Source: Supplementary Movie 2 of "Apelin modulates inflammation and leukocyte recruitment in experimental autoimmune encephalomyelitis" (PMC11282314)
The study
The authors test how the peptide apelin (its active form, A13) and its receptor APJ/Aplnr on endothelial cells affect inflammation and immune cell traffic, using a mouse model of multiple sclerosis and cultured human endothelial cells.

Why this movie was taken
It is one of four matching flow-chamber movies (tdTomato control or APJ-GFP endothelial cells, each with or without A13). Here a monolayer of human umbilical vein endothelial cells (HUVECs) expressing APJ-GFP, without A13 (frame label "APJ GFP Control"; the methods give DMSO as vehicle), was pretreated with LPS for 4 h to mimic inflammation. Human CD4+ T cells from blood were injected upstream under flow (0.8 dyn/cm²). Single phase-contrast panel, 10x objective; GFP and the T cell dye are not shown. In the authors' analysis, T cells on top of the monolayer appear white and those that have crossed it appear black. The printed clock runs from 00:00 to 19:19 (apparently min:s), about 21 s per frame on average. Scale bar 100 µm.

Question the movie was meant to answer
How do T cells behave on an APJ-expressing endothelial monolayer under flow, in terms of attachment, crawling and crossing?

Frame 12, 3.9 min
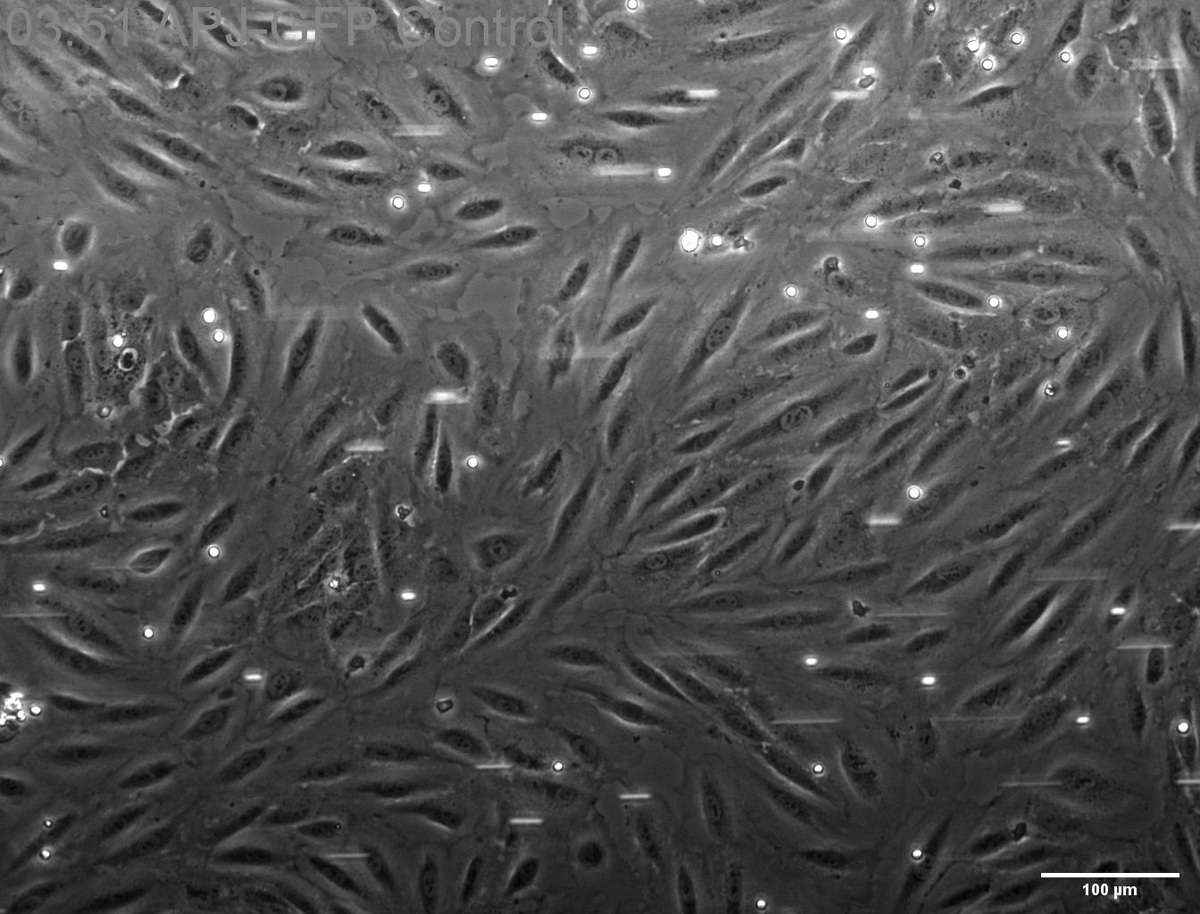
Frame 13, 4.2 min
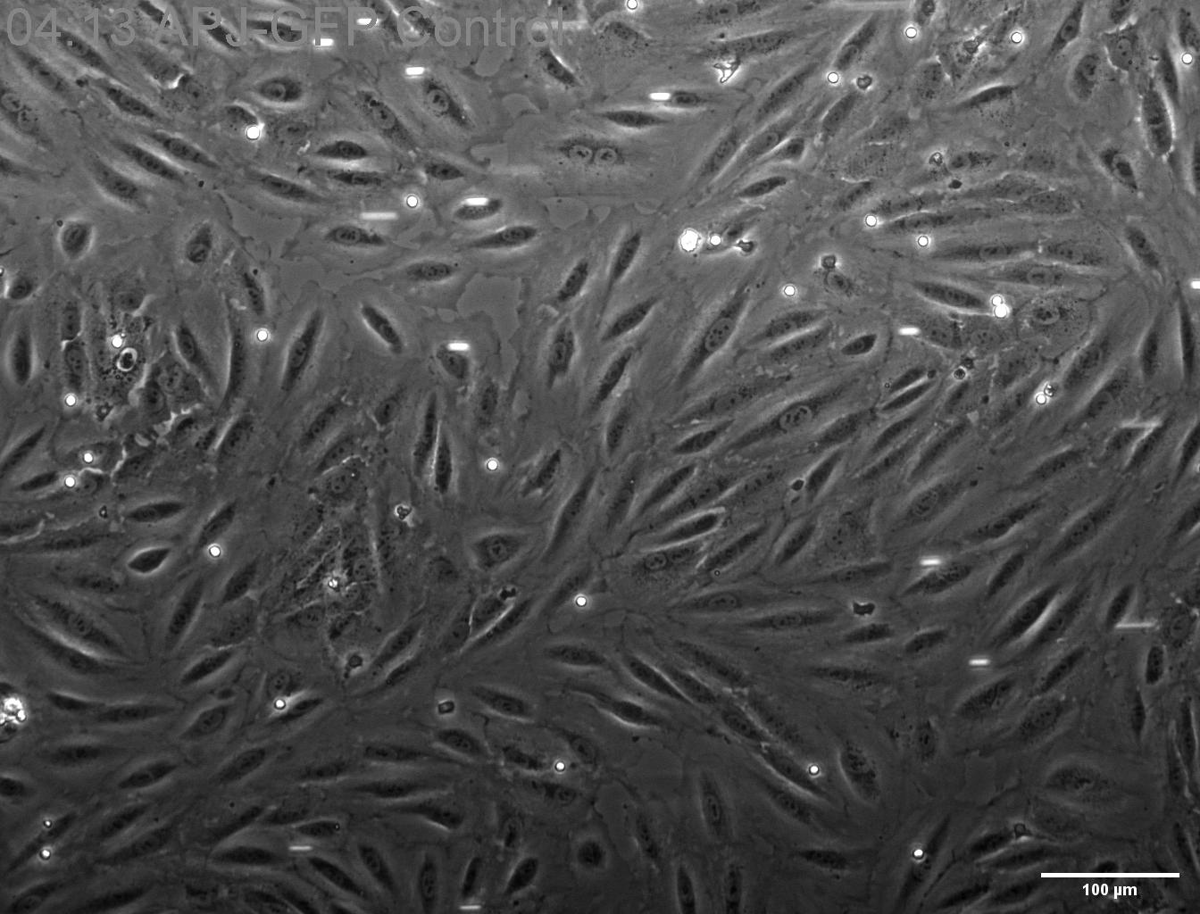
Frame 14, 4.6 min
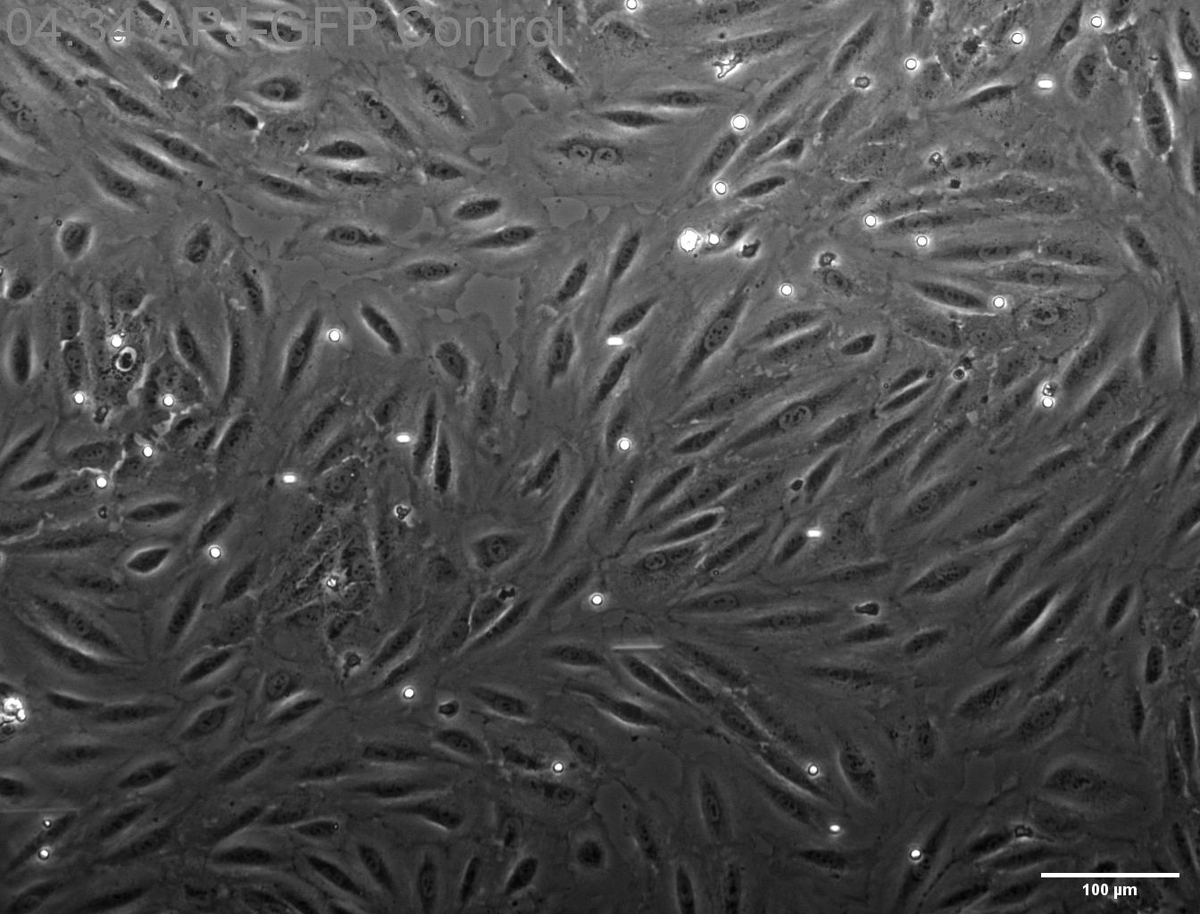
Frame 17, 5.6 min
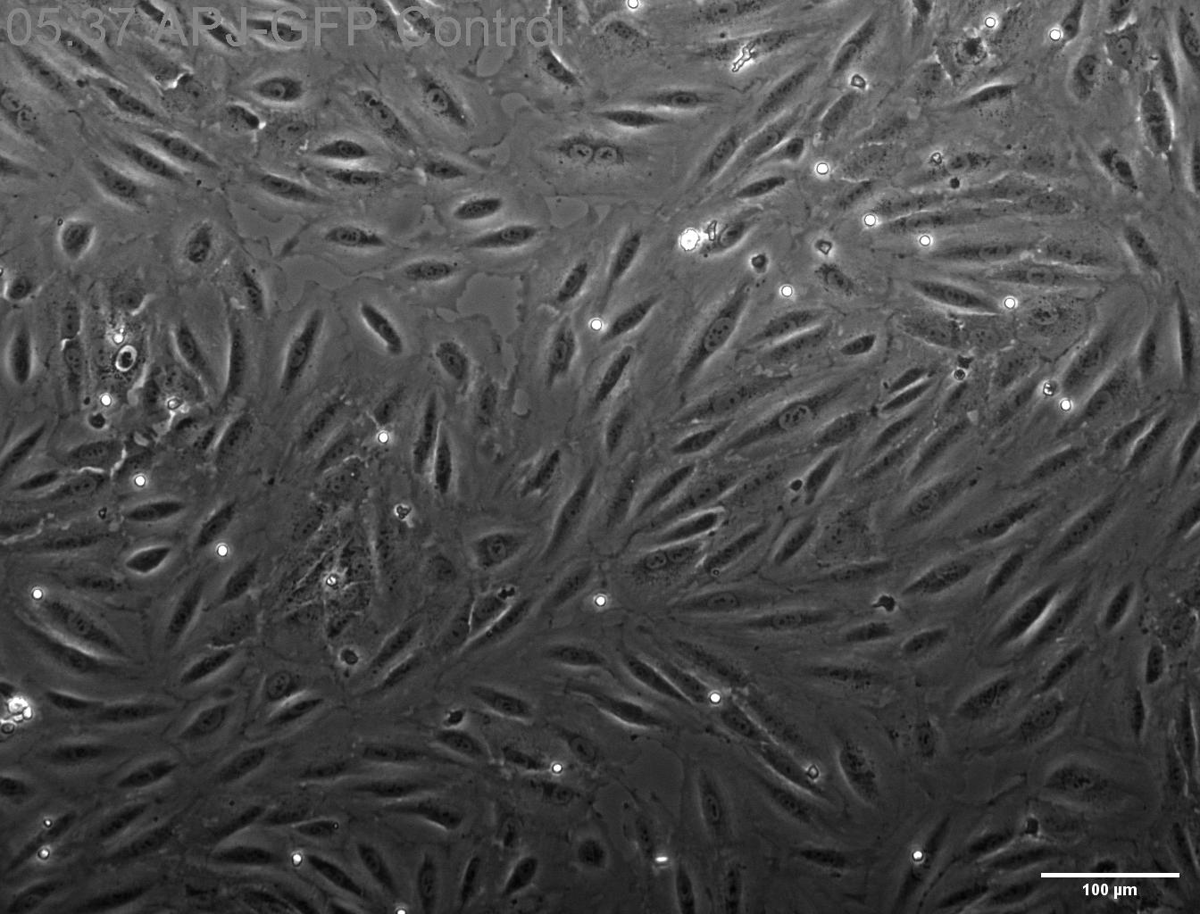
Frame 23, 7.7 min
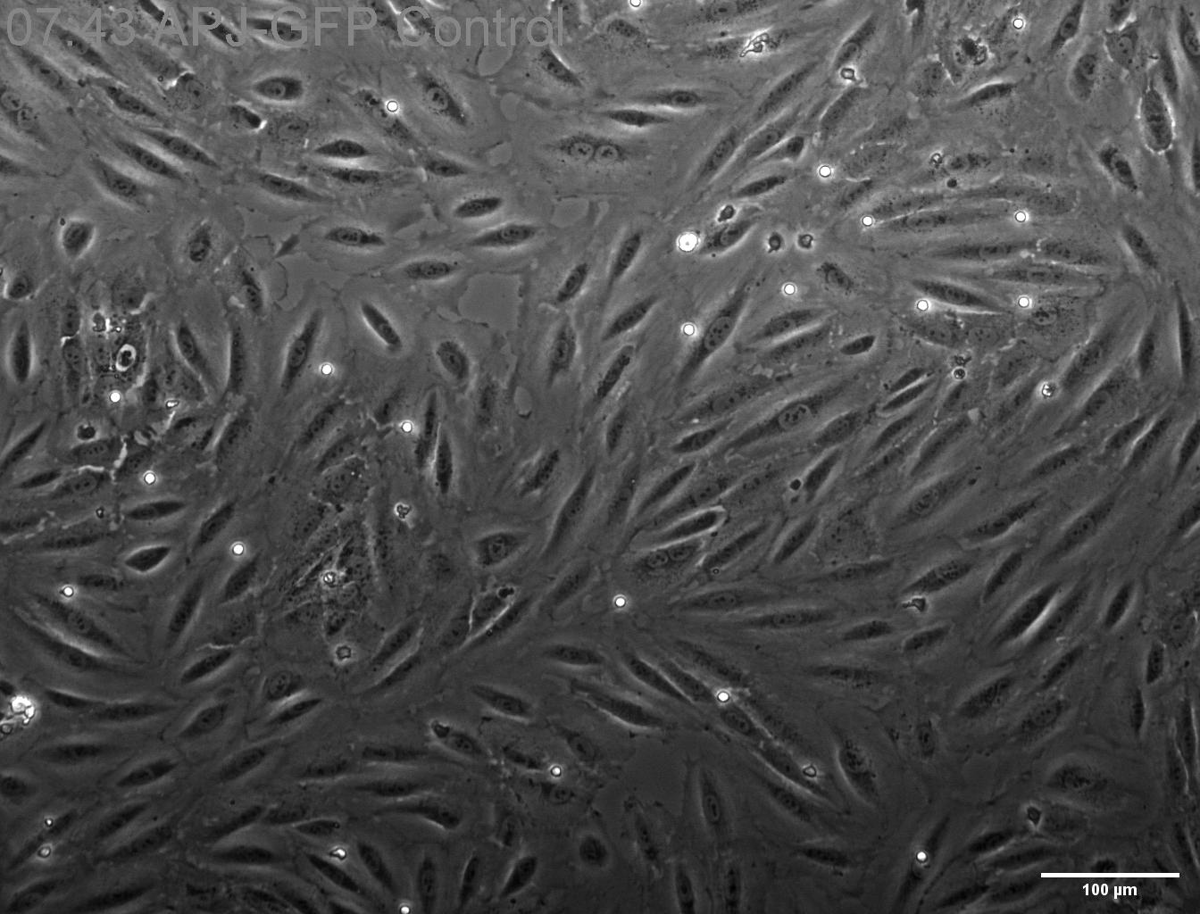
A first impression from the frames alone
Two probable crossers first flatten, then round up again, before the bright disc shrinks to a dot. Seen: the cell from the clump is flat and dark near 7 to 8 min, bright-edged from about 9 min, round and bright at 13.7 min, and then its disc shrinks over about a minute as a dark body grows. The notes record the same order in the left-hand cell (dark from about 4 min, round by 12.3 min, stepwise loss after 15.5 min). Inference: re-rounding may mark a T cell that has stopped crawling, perhaps anchored at an exit site with its body above the sheet, before passing through. The alternative is that rounding is failure and the later darkening is ordinary re-spreading.

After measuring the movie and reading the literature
T cells round up, then slip through
Two T cells crawling on a blood-vessel cell layer settle at one spot, thicken into a bright round body and then appear to sink through, but other cells thicken without crossing or cross without flattening first, and this order is already described in a published protocol.

Depth, the key test, cannot be made from these movies, and the count speaks against re-rounding as a necessary or committed step: 10 of 22 sinking events had no flat phase, and 9 of 21 re-brightening episodes did not sink.

The observation itself is real. The crawler from the clump is flat until about 8.5 min, phase-bright from 8.8 min and compact at 13.7 min; its disc then falls from 37 to 18 px in two frames while a dark body grows to 100 px over six. The left-hand cell rounds at 12.3 min, flattens again, and sinks only after a second, brief rounding near 14.8 min. The first reader missed that extra cycle.

What survives of the interpretation is slowing. The left-hand cell crawled about 31 um and then stayed within about 4 um over f31-43. Across four movies, cells about to sink moved a median 2.2 px in four frames (n=12), against 7.4 px for cells that re-brightened without sinking (n=9; p=0.008). This comparison was made after seeing the data, with hand scoring and unequal alignment. It also has exceptions: the clump cell moved 7.8 px over that window, another sinker 10.7 px, and three non-sinkers were nearly still. None of the nine non-sinkers detached, which goes against the first reader's stated refutation, but three were cut off by the end of the movie.

That the final dark body lies below the sheet is inferred. In the clump cell it is darker inside (0.41-0.45) than the earlier flat phase (0.59-0.71) and like cells that crossed directly. In the left-hand cell the flat phase (0.42-0.57) overlaps the crossed range, so contrast alone does not settle it there.

The order is present in 12 sinking events in three movies, including tdTomato cells with and without A13, so APJ-GFP is not needed. In one control cell the bright cap shrank, regrew and shrank again before sinking.

The source paper scores cells white or black and shows no shape sequence in the text and figures I opened. The nearest paper, PMC9254146, describes spreading T cells that return to a round shape before transcellular crossing, and flat dark cells that turn bright again without having crossed. Rounding before a protrusion is pushed through is also reported for antigen-driven crossing, and retracted pseudopods in 11 of 40 T cells. What remains is that crawling CD4 cells do it too. One caution follows: a single-frame white or black score might count the left-hand cell as crossed about ten minutes early.

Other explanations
1. Rounding is failure or idling and the final darkening is ordinary re-spreading: about 0.2. For: 9 of 21 episodes did not sink and B re-flattened once. Against: final dark bodies of A (interior 0.41-0.45) and B (0.31-0.47) overlap those of 3 direct crossers (0.29-0.56, one at 0.56 at f50) and A's flat phase was 0.59-0.71. This darkness test does not separate B, whose flat phase was 0.42-0.57.
2. Cell B had already crossed at about 4-10 min and came back up: about 0.1. For: that overlap in darkness. Against: its halo was brighter then (mostly 1.40-1.48 against 1.22-1.34 after), and a published protocol says flat cells on top can look dark and turn bright again, while truly crossed cells do not resurface (PMC9254146).
3. Focus or illumination artefact: about 0.02; neighbours do not change together.
4. Swap with another T cell: under 0.03 for A and B, continuous frame by frame; quite possible for the apparent reversal at (526,97) in Movie 1.

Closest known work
Nearest: PMC9254146 (passages opened), STAR Protocols 2022, human cytotoxic T cells on inflamed HUVEC under flow. Same: spreading cells quickly depolarise back to a rounded shape in transcellular crossing; crossed cells turn homogeneously dark; flat uncrossed cells can look dark and turn bright again. Differs: killer T cells, and its rounded (transcellular) route is said not to include apical migration, whereas A and B crawled first.
PMC9582530 (passages opened): T cells crossing through TCR signalling first round up, then push a blunt protrusion through; needs antigen or superantigen.
PMC5810271 (passages opened): 11 of 40 crossing T cells pulled pseudopods back to the apical side on meeting endothelial focal adhesions; no re-rounding in passages read.
PMC8121105 (passages opened): T cells extend and retract protrusions into endothelium; no re-rounding in passages read.
Left as new: only that crawling CD4 cells show the same order, and one whole-cap reversal.

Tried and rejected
Automatic crossing detection gave mostly endothelial false positives, so candidates were judged by eye. The first re-rounding detector returned mostly arrested cells and missed B; a stricter one still returned many arrivals, so non-sinkers are under-counted and the 12:9 ratio is not a success rate. Brief flashes at (60,310), f41-42 and f47, did not sink and are outside the 21. Anchoring of A weakened after the second trace. Reverse transmigration of B disfavoured, not excluded. The primary Schoppmeyer 2022 paper was not found.

